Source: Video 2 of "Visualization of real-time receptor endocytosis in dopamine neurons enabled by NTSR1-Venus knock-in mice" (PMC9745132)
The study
The authors made knock-in mice in which the neurotensin receptor NTSR1, a G protein-coupled receptor, carries the fluorescent protein Venus at its C-terminus, expressed from the endogenous gene. They use the mice to map the receptor and to follow its location in living neurons and brain slices.

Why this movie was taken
It is the vehicle control for a companion movie in which neurons receive 1 µM of the NTSR1 agonist PD149163. Primary hippocampal neurons from newborn Ntsr1 Venus/Venus mice, 7 days in culture, were imaged live at room temperature on an LSM710 confocal (60x objective in the caption, 63x in the methods). Single panel; yellow is the intrinsic Venus signal, reporting NTSR1-Venus. The methods give 20 min movies at 30 s intervals, with vehicle added at 1 min; this file has only 12 frames, so its frame spacing is uncertain. No clock or scale bar is visible in the frames checked.

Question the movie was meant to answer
Where is NTSR1-Venus in these neurons, and does its distribution change or stay the same after vehicle is added?

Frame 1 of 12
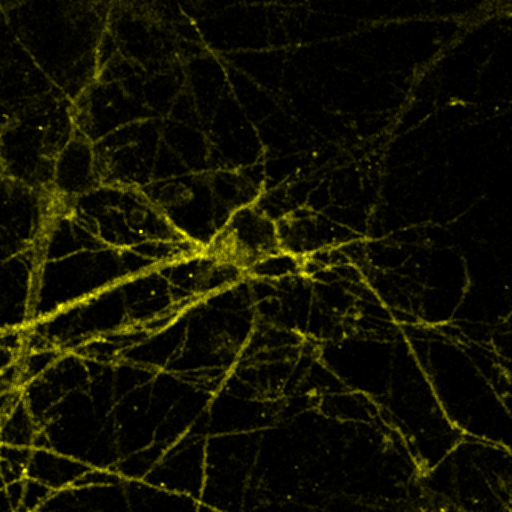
These cultured hippocampal neurons carry NTSR1 along much of their cell-body and dendrite-like surface, and the receptor appears to be in its resting distribution. NTSR1 is a G protein-coupled receptor for the peptide neurotensin. In other work, agonist binding activates G proteins, chiefly Gq, then recruits arrestins, and the receptor is internalised by clathrin-mediated endocytosis into endosomes. Because Venus sits on the receptor's C-terminus and is expressed from the endogenous gene, the signal follows the receptor itself at roughly native levels. Vehicle contains no agonist, so this culture tests whether handling, imaging or basal turnover alone would move it.

Here NTSR1-Venus runs almost continuously along thick, tapering processes, probably dendrites, and into thinner branches. One broad process is brighter along its edges than in its core, as expected for receptor in the plasma membrane. Around the cell bodies the receptor borders dark areas that are probably nuclei or unlabelled cell interior, while grainy signal beside them could be biosynthetic receptor in ER and Golgi, or membrane grazed by the optical section. Isolated bright puncta are few, and several lie off the processes, so they need not be endosomes. The frame shows little sign of widespread receptor clustering, though it cannot separate surface receptor from receptor just beneath it.

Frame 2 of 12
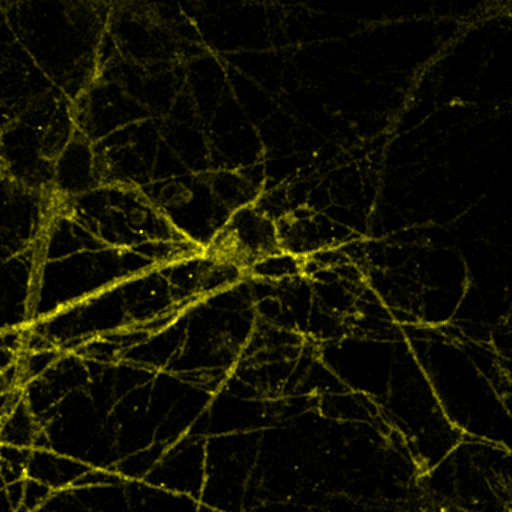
NTSR1 keeps its resting distribution over this interval. The receptor still runs continuously along the dendrite-like processes, the broad process still has brighter edges than core, and the grainy pool beside the central cell body keeps its shape. No new population of puncta appears along the shafts, so there is no sign of receptor gathering into endosomes. Some constitutive endocytosis and recycling is probably under way, but if the two balance, the overall pattern would stay like this. The uncertain frame spacing leaves open whether vehicle has been added yet.

The isolated bright spots between processes hold their positions, which fits material stuck to the dish or to unlabelled cells better than moving endosomes. A few thin branches near the neighbouring cell body change course slightly, possibly from normal motility of fine neurites. A faint outline and a broad process elsewhere become clearer, more likely through a small focus shift than through receptor delivery.

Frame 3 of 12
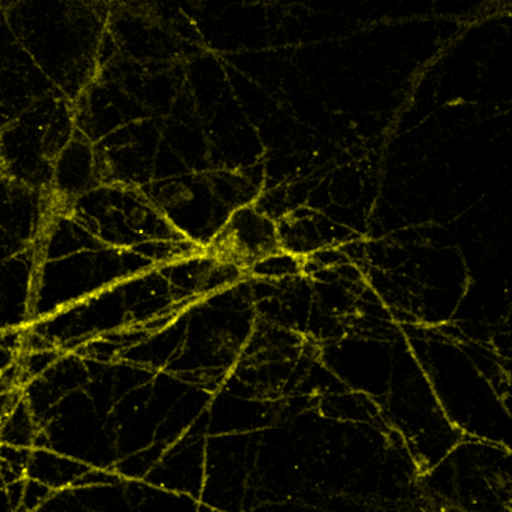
NTSR1 again stays spread along the dendrite-like processes, with no beading along the shafts and no new set of puncta. The neurons therefore show no sign of widespread receptor internalisation, and the isolated spots between processes still hold their places.

What does move is the fine membrane that carries the receptor. A short spur now projects from the side of the descending dendrite where there was only a bright bump, a small loop stands out from the bundle of processes beside the thick dendrite, and the twigs around the neighbouring cell body have rearranged. These are probably actin-driven filopodia and thin branches, which are typically motile in week-old cultures, with NTSR1 travelling in their membrane.

The grainy pool in the central cell body looks a little looser and reaches further around the probable nucleus. A slight focus change could cause this, so it is weak evidence for intracellular receptor traffic.

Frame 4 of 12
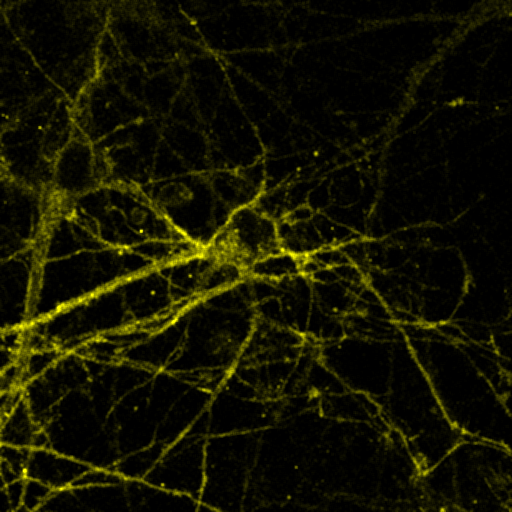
NTSR1 remains spread along the dendrite-like processes. The thick dendrite leaving the central cell body has a few brighter patches, but they were already present and look no more numerous or compact, so they are better read as uneven membrane or short protrusions than as newly formed endosomes. The grainy pool beside the probable nucleus also persists without condensing, which weakens the earlier hint of intracellular traffic.

Fine neurites continue to remodel. The small loop beside the dendrite bundle is lower and fainter, and thin branches around the neighbouring cell body have shifted again, while the spur on the descending dendrite persists. This fits local, probably actin-driven, motility that carries receptor-bearing membrane without redistributing receptor across the cell.

Some thin processes look more continuous and a dark oval below the central cell body has a sharper rim, but a slight focus change could explain both, so they do not show receptor delivery.

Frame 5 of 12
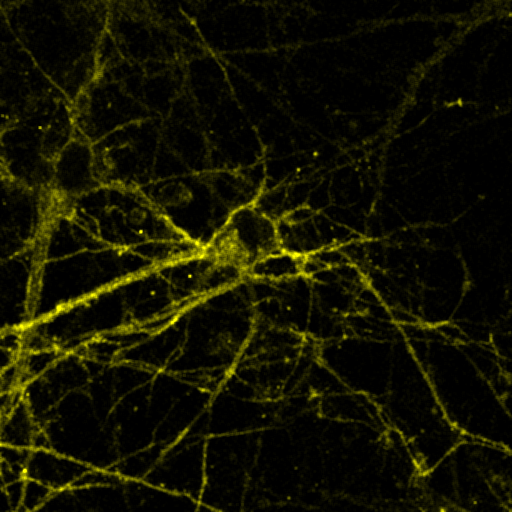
NTSR1 still lines the cell-body edges and dendrite-like processes, with no new puncta along the shafts. The patches on the thick dendrite are, if anything, less distinct than before, which argues against receptor steadily accumulating in endosomes there.

Fine membrane supplies the visible change. The spur on the descending dendrite, which had pointed straight out, is now shorter and joined to the shaft only by a thin link, so this receptor-bearing protrusion has probably begun to retract or bend. On the long neurite beyond the central cell, a stretch near the soma has widened into a brighter swelling. It could be a varicosity, piled-up membrane or the start of a branch, and receptor signal alone cannot say which.

The grainy pool beside the probable nucleus keeps its brightness, while the curved neurite at the far side of the network loses about a quarter of its signal. A slight focus shift explains that better than receptor moving inward. The pool's persistence favours intracellular receptor, probably in ER or Golgi, over grazed surface membrane. Isolated spots stay put; two below the cell body brighten in place, which is not evidence of new trafficking.

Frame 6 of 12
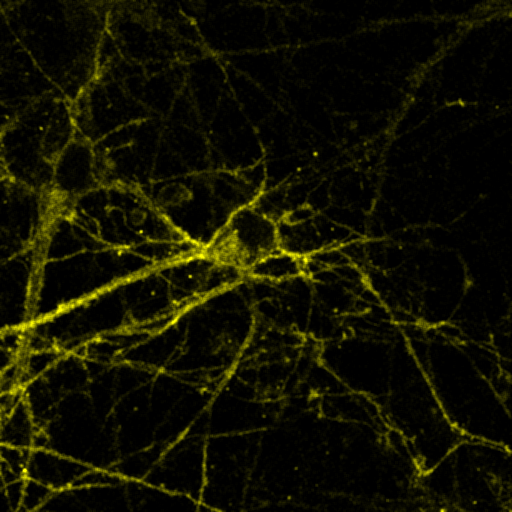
NTSR1 stays spread along the dendrite-like shafts while the finest neurites keep remodelling around them. The thick dendrite from the central cell body is still continuously lined with receptor, the broad neighbouring process still has brighter edges than core, and no new row of puncta appears, so there is still no sign of widespread internalisation. The grainy pool keeps its place and its border with the probable nucleus, consistent with a stable biosynthetic pool.

The movement is in the thin membrane. The spur on the descending dendrite has curled into a small irregular clump, so it was a motile protrusion rather than a new stable branch. Strands of the dendrite bundle meet differently around a small triangular web, and a small hook appears among the fine branches beyond the central cell. The swelling on the long neurite there remains. Probably actin-driven motility carries receptor-bearing membrane with it.

Faint thin neurites and several isolated spots dim together, while the thick shafts keep their brightness. That pattern points to a slight focus shift, since bleaching or receptor loss should also dim the shafts.

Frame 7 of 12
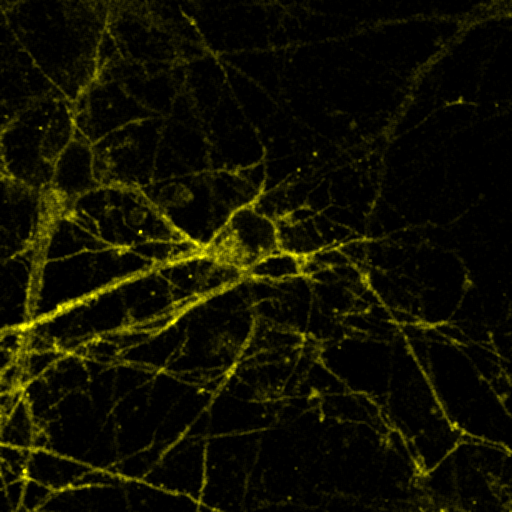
NTSR1 keeps its spread along the dendrite-like shafts, still without new rows of puncta, so basal turnover and handling have not produced visible net internalisation. The thick dendrite's bright patches remain attached to its outline, and a tiny loop now stands out from its underside. This suggests that some of the unevenness there is short, receptor-bearing protrusions rather than endosomes.

Fine membrane is remodelling in several places. Beside the central cell's probable nucleus, a loop of fine neurite has become a more open, branched tuft. The clump left by the spur on the descending dendrite has gathered into a compact bright blob beside the shaft. Seen in this frame alone it could pass for an endosome, but its history marks it as folded protrusion membrane. The small hook among the fine branches beyond the cell is gone, so it was short-lived or left the optical section, while the swelling on the long neurite there is now compact and bright.

The central cell's grainy pool changes only slightly, without condensing or emptying, so it gives no sign of receptor moving to or from the surface.

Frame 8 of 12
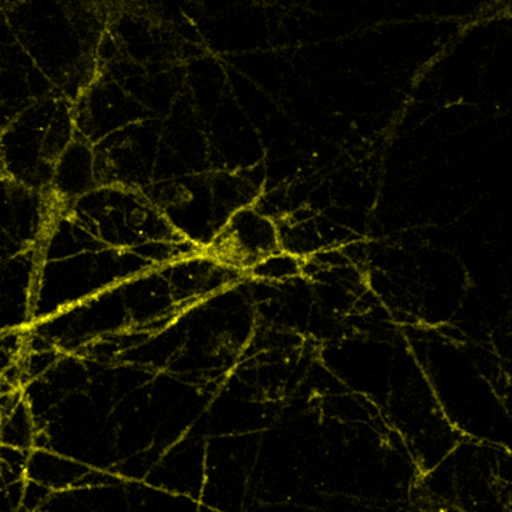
NTSR1 remains spread along the dendrite-like shafts, with no new rows of puncta, so these neurons still show no visible net internalisation. The thick dendrite's bright patches stay in the same stretch, and the tiny loop on its underside is no longer distinct. Short, bristle-like projections now stand out along that dendrite and the broad neighbouring process, whose edges remain brighter than its core. They are probably filopodia or immature spines carrying receptor in their membrane, which supports reading the uneven outline as surface protrusions.

Most of the other change is optical. The finest neurites fade across the whole field, by roughly a fifth, and the blob beside the descending dendrite dims too, while the thick dendrite keeps its brightness and the central cell's pool gains a few per cent. A focal plane shifted away from the thinnest neurites would produce this. Bleaching or loss of receptor would also dim the thick shafts, and endocytosis would leave beads along the thin ones.

A twig leaving the descending dendrite looks straighter, consistent with continuing, probably actin-driven, motility.

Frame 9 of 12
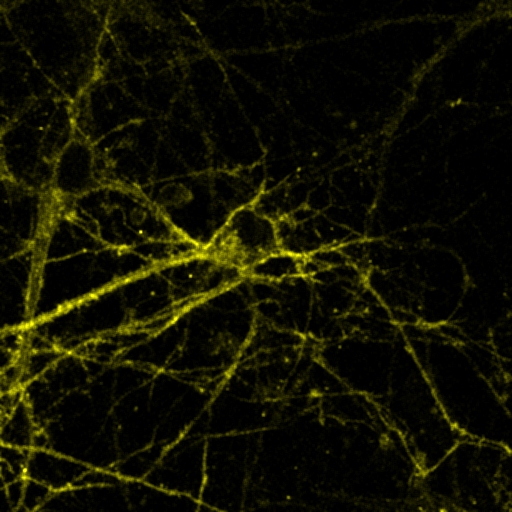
NTSR1 still runs continuously along the dendrite-like shafts, with no new rows of puncta, so the receptor shows no net shift into visible endosomes. The finest neurites, including the curved far one, regain much of the signal they had just lost. Receptor had therefore not left them; the section had moved and largely returned. The central cell's pool dims by several per cent at the same time, as the same focus shift would predict.

The bright stretch of the thick dendrite stays in place, and its bristle-like projections are less distinct. They may have shortened or bent, as filopodia do, or left the optical section.

Thin membrane continues to rearrange. The swelling on the long neurite beyond the central cell is no longer a compact mass: a short arm now leaves its side, giving a forked outline, so it may be a site of side-branch formation. A broader fan of fine membrane stands above the dendrite bundle. A twig hanging from a neurite crossing below reaches further again; it was already there in earlier frames, so it is not new growth. Local, probably actin-driven, motility could explain these shape changes.

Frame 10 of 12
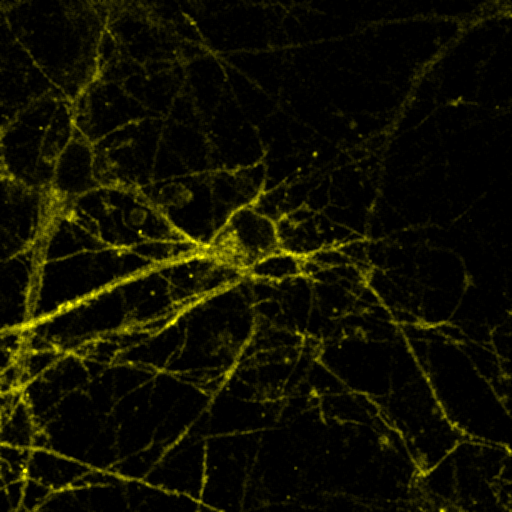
NTSR1 still lines the dendrite-like shafts continuously, without new rows of puncta, so basal turnover continues without visible net internalisation. The thick dendrite's bright stretch remains in place, divided into a few patches where its signal has been uneven before.

Fine receptor-bearing membrane keeps changing shape. The swelling on the long neurite beyond the central cell has opened into a wider fork, with a web of membrane between the shaft and its side arm, which favours a forming branch over a passing organelle cluster. The fan above the dendrite bundle has shrunk to a low tuft, and the small curl at the top of the descending dendrite has opened into a hook. These changes are probably actin-driven, although a tilt out of the optical section could contribute. The twig hanging from the lower neurite is fainter but still present.

The central cell's grainy pool brightens by only a few per cent while the curved far neurite breaks up and fades. A small focus shift explains this better than receptor moving inward. One isolated spot beyond the cell brightens in place and gives no evidence of trafficking.

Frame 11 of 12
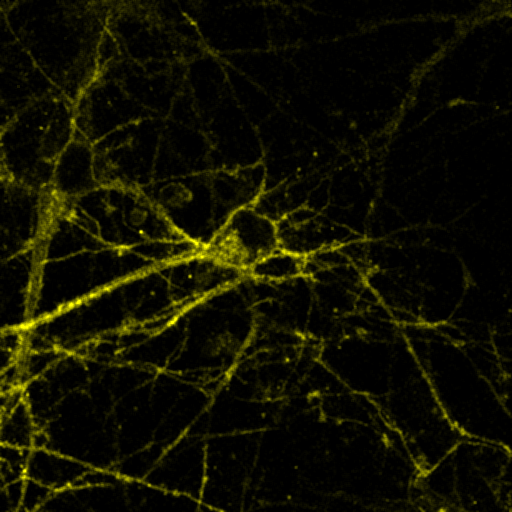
NTSR1 remains in its resting pattern along the dendrite-like shafts, without a new row of puncta across the network. The thick dendrite's bright stretch looks like a few separate patches, as it has on and off before, and its average brightness has not changed. The patches lie where signal has been uneven all along, so they are not good evidence that endosomes have begun to form. The broad neighbouring process keeps brighter edges than core, consistent with receptor staying at the surface.

Thin branches account for the clearer changes. On the long neurite beyond the central cell, the forked swelling has resolved into a slimmer shaft with a distinct side arm ending in a brighter tip. This looks like a young side branch, with NTSR1 already in its membrane. Beside the neighbouring cell body, a crooked twig has smoothed into a bowed strand, and below the dendrite bundle a fine branch now ends in a blunt, brighter tip. That tip could be a retracting end or membrane folded into the section; actin-driven motility probably contributes.

The central cell's grainy pool persists beside the probable nucleus, without visible net inward movement of receptor.

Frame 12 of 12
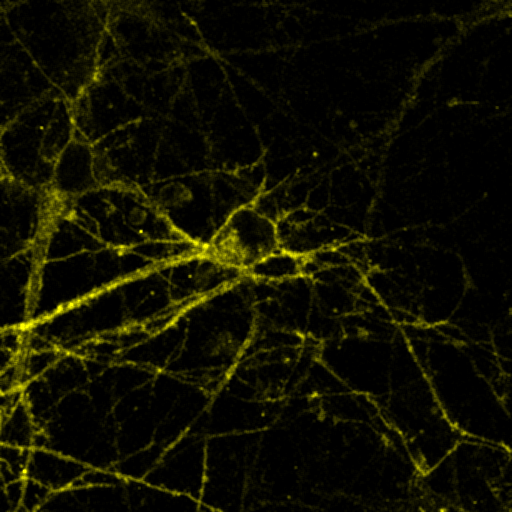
NTSR1 ends the movie in the resting distribution it began with, along the cell-body edges and dendrite-like shafts. The thick dendrite is still patchy, somewhat more so than at the start, but its average signal is unchanged and the same change does not spread to other shafts. Uneven membrane and short protrusions could explain it; a few local endosomes cannot be excluded. The broad neighbouring process still has brighter edges than core, and isolated spots between processes stay put.

Fine receptor-bearing membrane is still moving. The side arm on the long neurite beyond the central cell is larger and reaches further, with receptor along it, while the old swelling at its base has slimmed. The blunt tip below the dendrite bundle is thinner and dimmer, probably through actin-driven motility or a slight tilt out of section. The central cell's pool stays within its earlier fluctuations.

Constitutive endocytosis and recycling probably balance here, though room temperature would slow both. Handling and imaging alone caused no visible net internalisation. Movement of single small vesicles, or exchange between the surface and the membrane just beneath it, could still be missed.

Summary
NTSR1 is a neurotensin-activated G protein-coupled receptor. In other work, agonist drives it into early endosomes, from which it can recycle (shown in colonocytes, PMC4763298). Here NTSR1-Venus lines cell-body edges, thick dendrite-like processes and fine branches throughout frames 1–12. A grainy pool beside the central cell's probable nucleus persists, probably biosynthetic receptor in ER or Golgi.

Fine receptor-bearing membrane does change. A spur leaves the descending dendrite by frame 3 and curls into a blob by frame 7. A swelling on the long neurite beyond the central cell builds up by frames 5–7, forks in frames 9–10 and leaves a side arm by frames 11–12. Actin-driven motility probably contributes. Faint thin neurites dim by about a fifth over the movie, with an extra dip in frame 8, while the brightest shafts keep their signal; focus drift fits this better than bleaching or receptor loss.

Elapsed time is uncertain: 12 frames span about 5.5 min at 30 s spacing, or 20 min if they sample the whole recording. Vehicle, added at 1 min, would then arrive near frame 3 or between frames 1 and 2. No network-wide redistribution follows.

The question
NTSR1-Venus lies along cell-body borders and neurites, with an additional pool beside the nucleus. Its overall distribution stays the same after vehicle. Compact spots along the processes, scored relative to the local shaft, number 43 in frame 1 and 50 in frame 12. The same measure in the 12-frame companion movie with agonist rises from 24 to 204, with beading visible from about frames 4–5, so it would have caught internalisation of that size. If both files were sampled alike, the control also covers the period over which agonist acts.

The answer is clear at the level of whole processes, but only partial at the membrane. Brighter edges on the broad process suggest surface receptor, yet confocal resolution cannot exclude receptor just beneath it. The thick dendrite becomes slightly patchier toward frame 12 at unchanged average signal, so a few local endosomes remain possible there. Uncertain timing, focus drift and a single field also limit the control.

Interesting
1. NTSR1 appears to enter motile fine protrusions, such as the frame 3–4 spur and frame 8 bristles. These could be filopodia sampling neurotensin or young synaptic contacts. I am fairly confident that branches move, less so about their identity. The spur's later curl into a compact blob also shows how a protrusion could be miscounted as an endosome in a single frame. A membrane marker, z-stacks, low-dose latrunculin and later PSD-95 or Bassoon staining would test this.

2. The swelling on the long neurite slims as a receptor-bearing side arm grows from it. It could be a nascent interstitial branch, or a neighbouring fine process that was bunched against the shaft and then spread. I favour a branch with moderate confidence. Dual imaging with a cytosolic fill, F-actin and Rab5 or Rab11 would separate outgrowth, volume and receptor accumulation.

3. The perinuclear pool suggests a sizeable intracellular reserve of receptor. I am moderately confident that it is intracellular, but not which organelle holds it. ER and Golgi markers, surface anti-GFP labelling without permeabilisation, and cycloheximide or brefeldin A could identify it and test whether it supplies the dendrites.

